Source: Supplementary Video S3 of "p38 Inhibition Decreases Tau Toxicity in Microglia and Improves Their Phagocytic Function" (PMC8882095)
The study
The authors add recombinant human tau protein to primary microglia cultured from newborn C57BL/6J mice and study cell death, tau uptake, p38 MAPK signalling and migration.

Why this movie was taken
It compares tau with its control, with and without cytochalasin D (CytoD), a drug used to inhibit phagocytosis. Cells had 30 min pre-treatment with 10 µM CytoD or vehicle (DMSO), then 0.5 µM tau or PBS (control), and were placed in the imager immediately. Four panels: upper left PBS + DMSO; upper right tau + DMSO; lower left PBS + CytoD; lower right tau + CytoD. Orange lines are software outlines of the cells. Red dots mark cytotoxicity, from Cytotox Red, a nucleic acid dye used to detect cell death. Incucyte live imaging, 10× objective, one image per hour; printed clock 0 to 24 h. Each panel is 1.29 × 1.29 mm; scale bar 400 µm.

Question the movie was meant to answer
Does blocking phagocytosis change how much cell death is seen in microglia given tau, and does the drug alone have any effect?

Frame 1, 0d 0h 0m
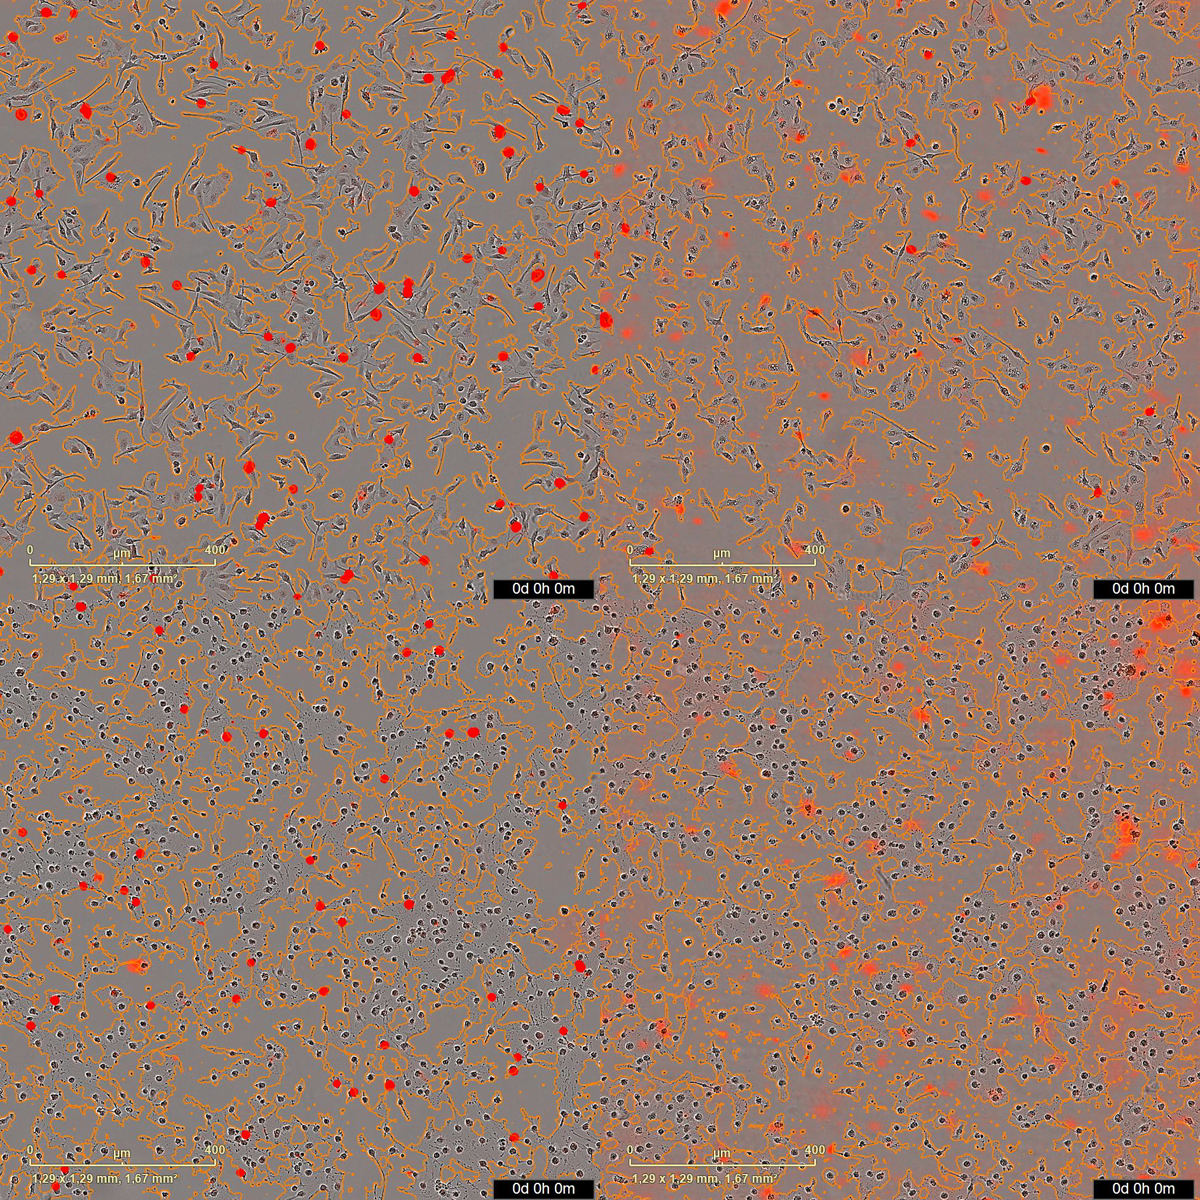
These are primary microglia, the brain's resident phagocytes. Actin polymerisation beneath their membrane drives spreading, crawling and the cups that engulf debris or protein. CytoD caps the growing ends of actin filaments, so it should block engulfment, but also motility and shape control. Cytotox Red is normally excluded by intact membranes and lights up nucleic acid once a cell becomes leaky. The experiment asks whether tau-associated death depends on uptake, and whether the drug harms cells by itself.

The drug has already acted during pre-treatment: in both CytoD panels the cell bodies are rounded and compact, with thin, ragged extensions between them, as expected when cortical actin collapses. Vehicle-treated cells remain spread, elongated or branched, so their cytoskeleton is working. Tau + DMSO cells look somewhat shorter and broader than their PBS controls, but a very fast tau response cannot be separated from differences between wells.

Both PBS panels contain scattered, sharp Cytotox Red spots, a baseline of dead cells probably left from culture and handling. Both tau wells show fewer sharp spots but a diffuse haze and blurred patches, often away from cells. Since this appears with or without CytoD, it is probably dye associated with extracellular tau or debris rather than death, and could confound early counts.

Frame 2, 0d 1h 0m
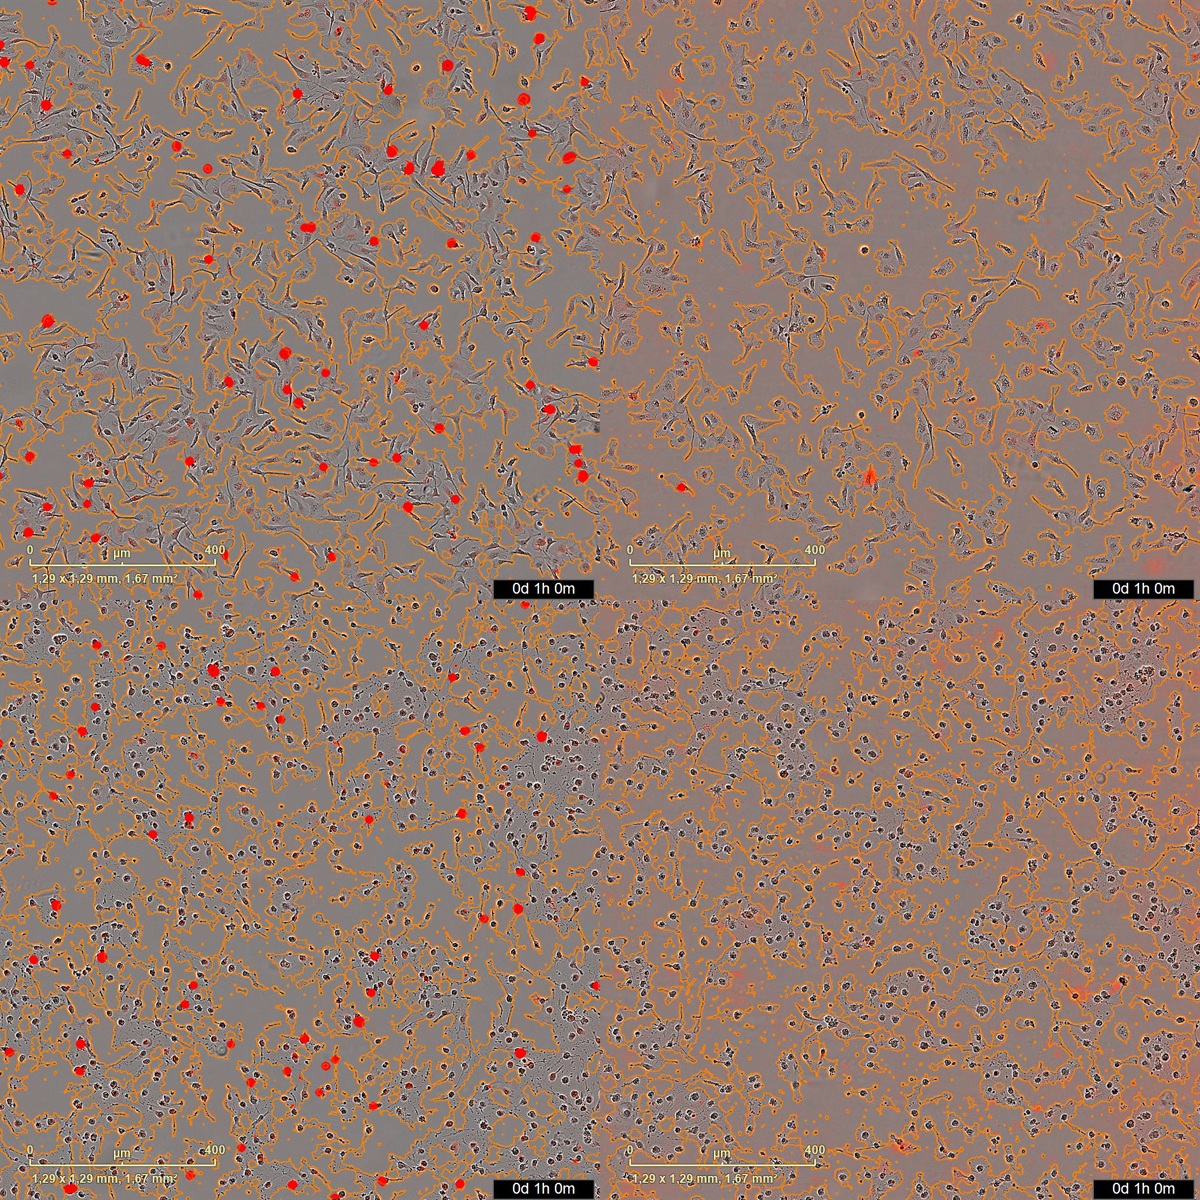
The microglia show no clear wave of new death in this first hour. The PBS wells keep scattered, sharp Cytotox Red spots at roughly their starting density with or without CytoD, so the drug has not yet made many cells leaky, although it still holds them rounded with thin, beaded extensions. The fields of view have shifted between images, so changed cell positions should not be read as migration.

The main change is outside the cells: the blurred Cytotox Red patches in both tau wells have largely faded to a weak, uneven haze. Dead nuclei would normally stay stained, so this supports the earlier view that the patches were not dying cells. Because they fade even where CytoD blocks actin, phagocytic clearance is not needed to explain it; dye–tau material probably dispersed or settled. Some tau + CytoD cell bodies carry faint signal, which could be bound material or early leakage. Tau + DMSO cells remain attached and spread, with very few sharp spots.

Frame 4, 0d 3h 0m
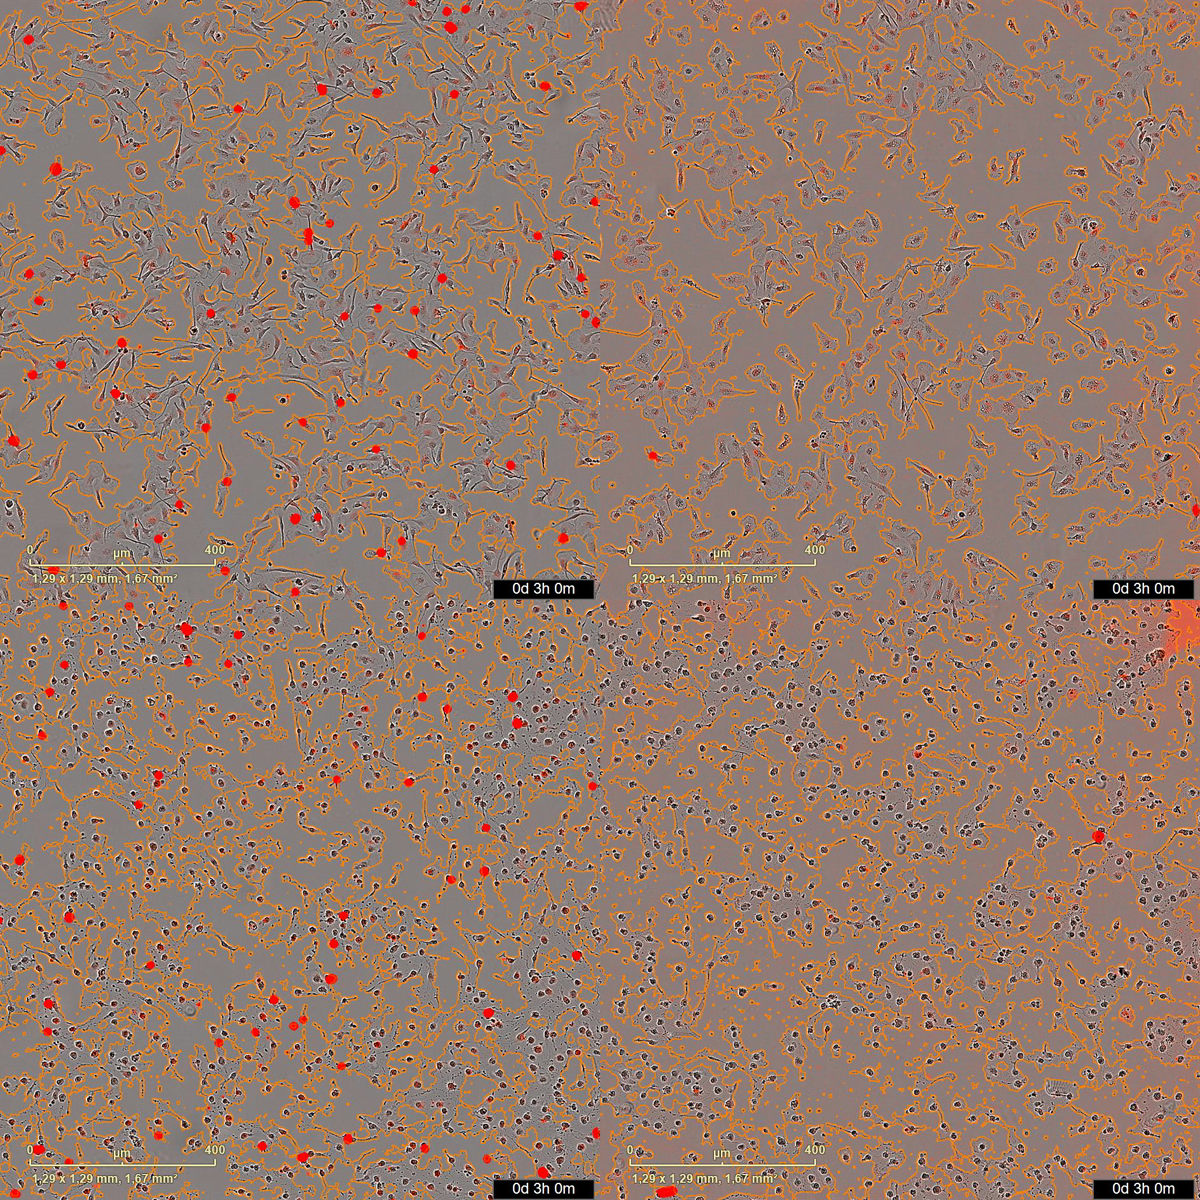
The microglia remain largely intact through the third hour, with no wave of death from either tau or CytoD. Sharp Cytotox Red spots stay at about the same density in both PBS wells, so actin disruption alone has still not made many cells leaky. Tau + DMSO keeps only a couple of sharp spots; tau + CytoD gains a persistent one by 2 h and another at the field edge by 3 h, too few to separate from chance or the shifting view.

Vehicle-treated microglia stay spread, and many in tau look broader and more granular than the long PBS cells. This could reflect uptake or activation, but no label shows tau inside them. The CytoD cells remain rounded, so the block persists.

The tau haze thins further, except for a diffuse patch that brightens beside a clump of CytoD cells, probably dye-bound material gathering there. Faint signal also lies inside spread PBS cells, so the weak signal noted earlier in tau + CytoD need not indicate bound tau or leakage.

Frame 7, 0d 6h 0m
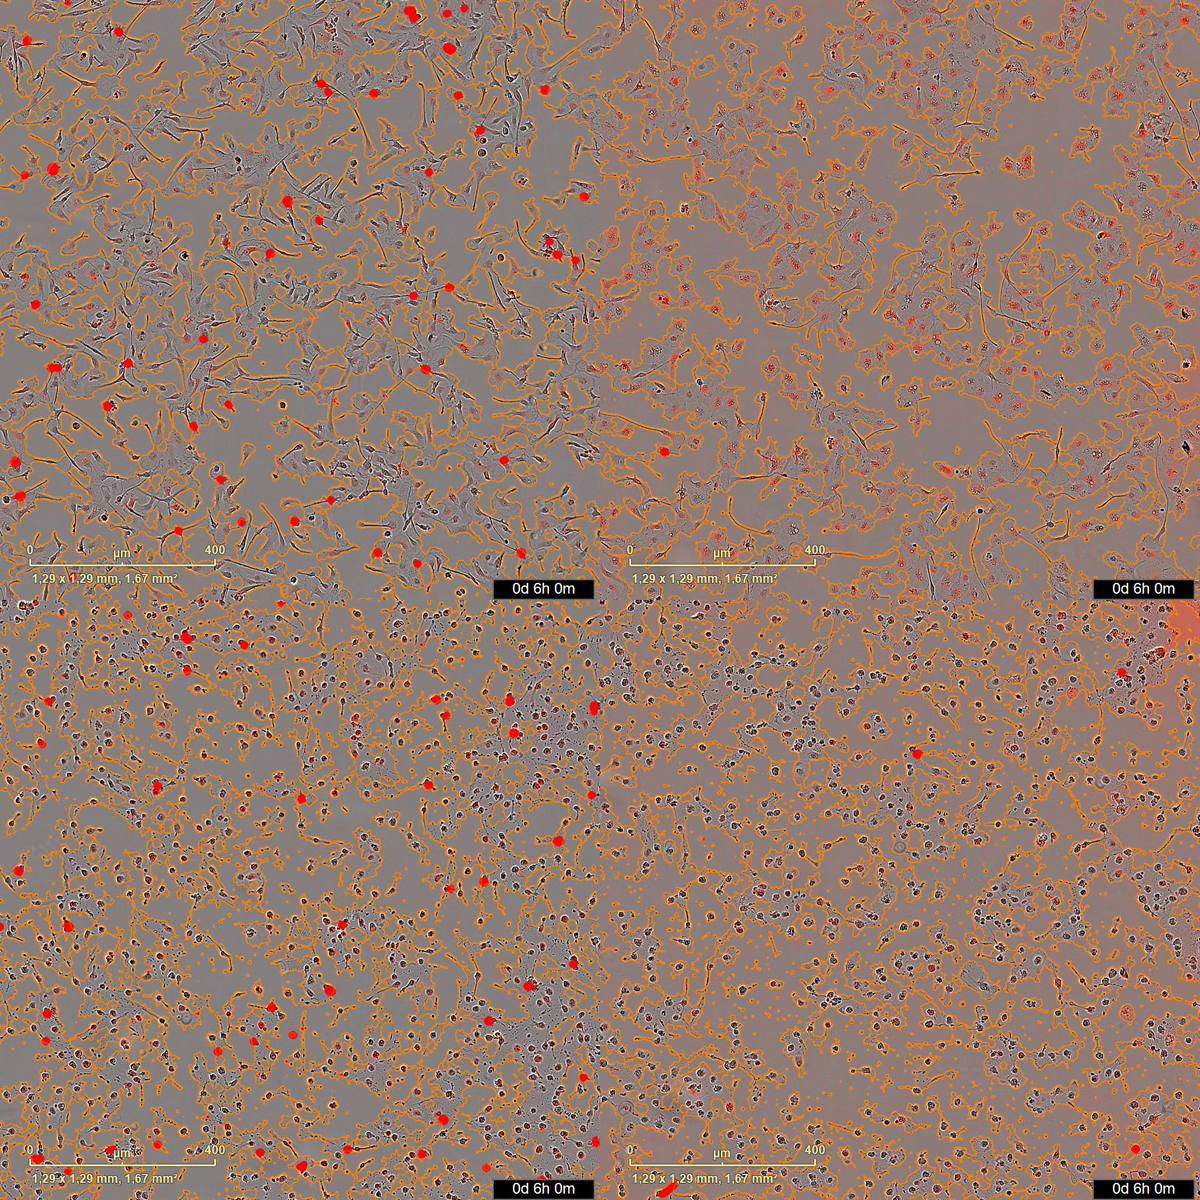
The clearest response is in tau + DMSO. These microglia are alive and remodelling: many are now broad and flattened, and the area of bright, grainy Cytotox Red signal inside them has grown about fourfold since 3 h. They remain attached, with only one to a few strong, sharp spots, so the grains are unlikely to mark ruptured cells. They could be dye, debris or dye-bound tau gathered into endosomes and lysosomes. The signal is weaker in the rounded tau + CytoD cells, which would fit actin-dependent uptake, but fainter grains also lie inside PBS cells, even under CytoD. The material is therefore not tau-specific, although tau strengthens it. In the study's companion movie with Cy5-labelled tau, CytoD sharply lowers the number of tau-positive cells by 4 h, so the drug does restrict tau uptake.

Actin loss has also frozen the cells: CytoD clusters keep nearly the same arrangement, whereas vehicle cells change shape and neighbours from hour to hour.

Death still does not surge. Sharp spots in both PBS wells fall slightly, while tau + CytoD has only a few, with some appearing and an earlier one disappearing, perhaps by detachment. The tau haze has not simply kept thinning: it fluctuates, and is again prominent at one edge.

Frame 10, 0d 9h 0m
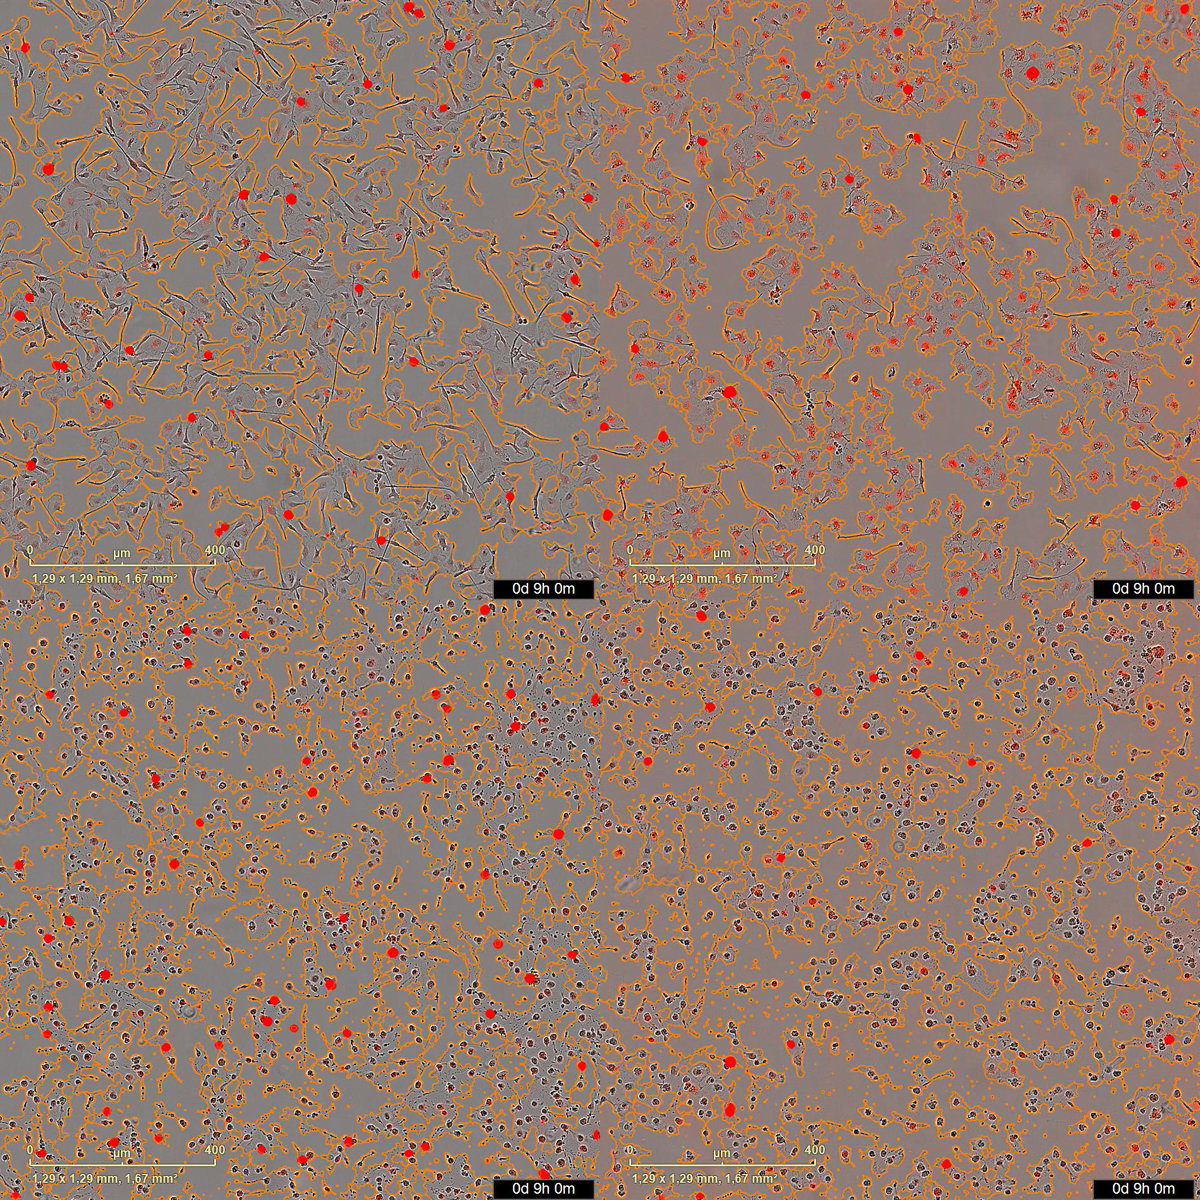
Tau-treated microglia now begin to show sharp Cytotox Red spots, the first clear sign of rising permeability in either tau well. Tau + DMSO climbs from about one spot at 6 h to roughly twenty-five by 9 h, mostly after 7 h. Tau + CytoD rises from a few to nearly twenty, mainly in the last hour, so actin disruption has not prevented the rise. If it is death, that argues against phagocytosis being strictly required, although other uptake or surface signalling could contribute.

Both tau wells are still no higher than their PBS controls: PBS + DMSO has drifted down to about thirty, while PBS + CytoD goes from the mid-forties to just over fifty. Several tau + DMSO spots do not persist where they appeared, perhaps because dead cells detach or are moved.

The grainy signal inside spread tau + DMSO cells strengthens further and then holds. Some tau + CytoD bodies carry it too, but PBS + CytoD bodies carry at least as much, so it cannot be used to judge whether tau entered despite the drug. Some sharp spots could be accumulated dye crossing the detection threshold.

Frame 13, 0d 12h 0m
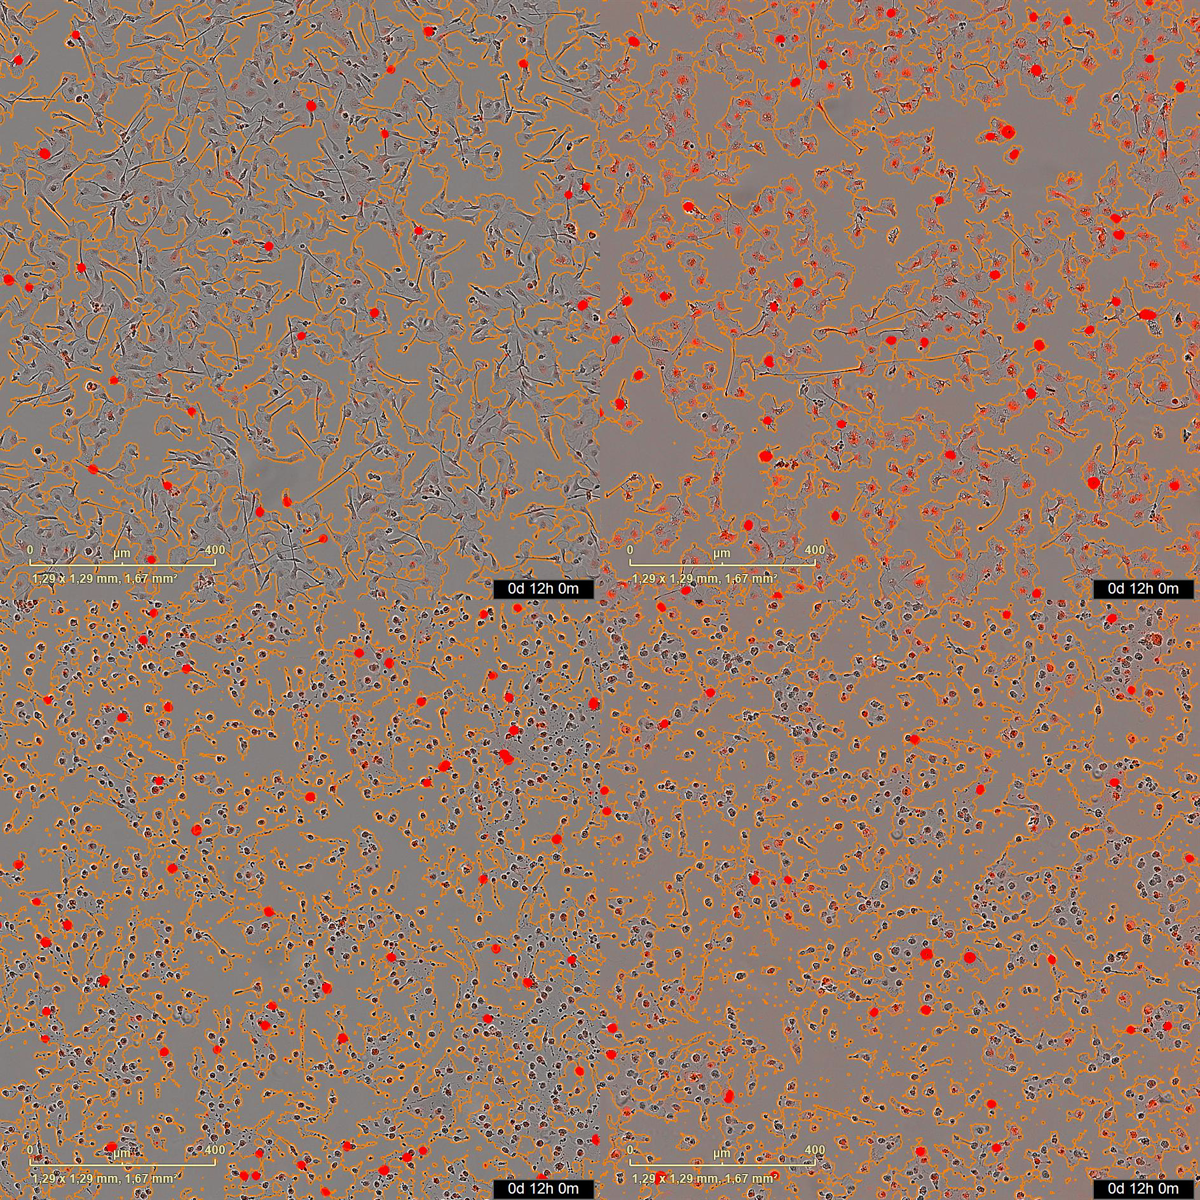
Tau-treated microglia are becoming permeable faster, and the vehicle well now clearly exceeds its control. Sharp Cytotox Red spots in tau + DMSO climb from about twenty-five to fifty, while PBS + DMSO stays near twenty-five to thirty. Some spots lie on rounded, retracted cells, favouring real death over mere dye build-up for at least those. Most neighbours remain broad and attached with grainy signal inside, so death is scattered among cells that are still holding on.

Tau + CytoD rises from nearly twenty to the low thirties by 11 h, then slips to about thirty. Some spots persist on the same frozen cells, as expected of lasting membrane leakage, but many come and go from hour to hour on cells that barely move, so part of this signal lies near the detection threshold. PBS + CytoD goes from just over fifty to the mid-fifties, mostly in its earlier places, so the drug alone adds little new death over these hours.

CytoD may therefore slow the tau-associated rise without abolishing it, perhaps by limiting uptake. However, one field per condition and unequal starting counts make this provisional, and CytoD disrupts more than phagocytosis.

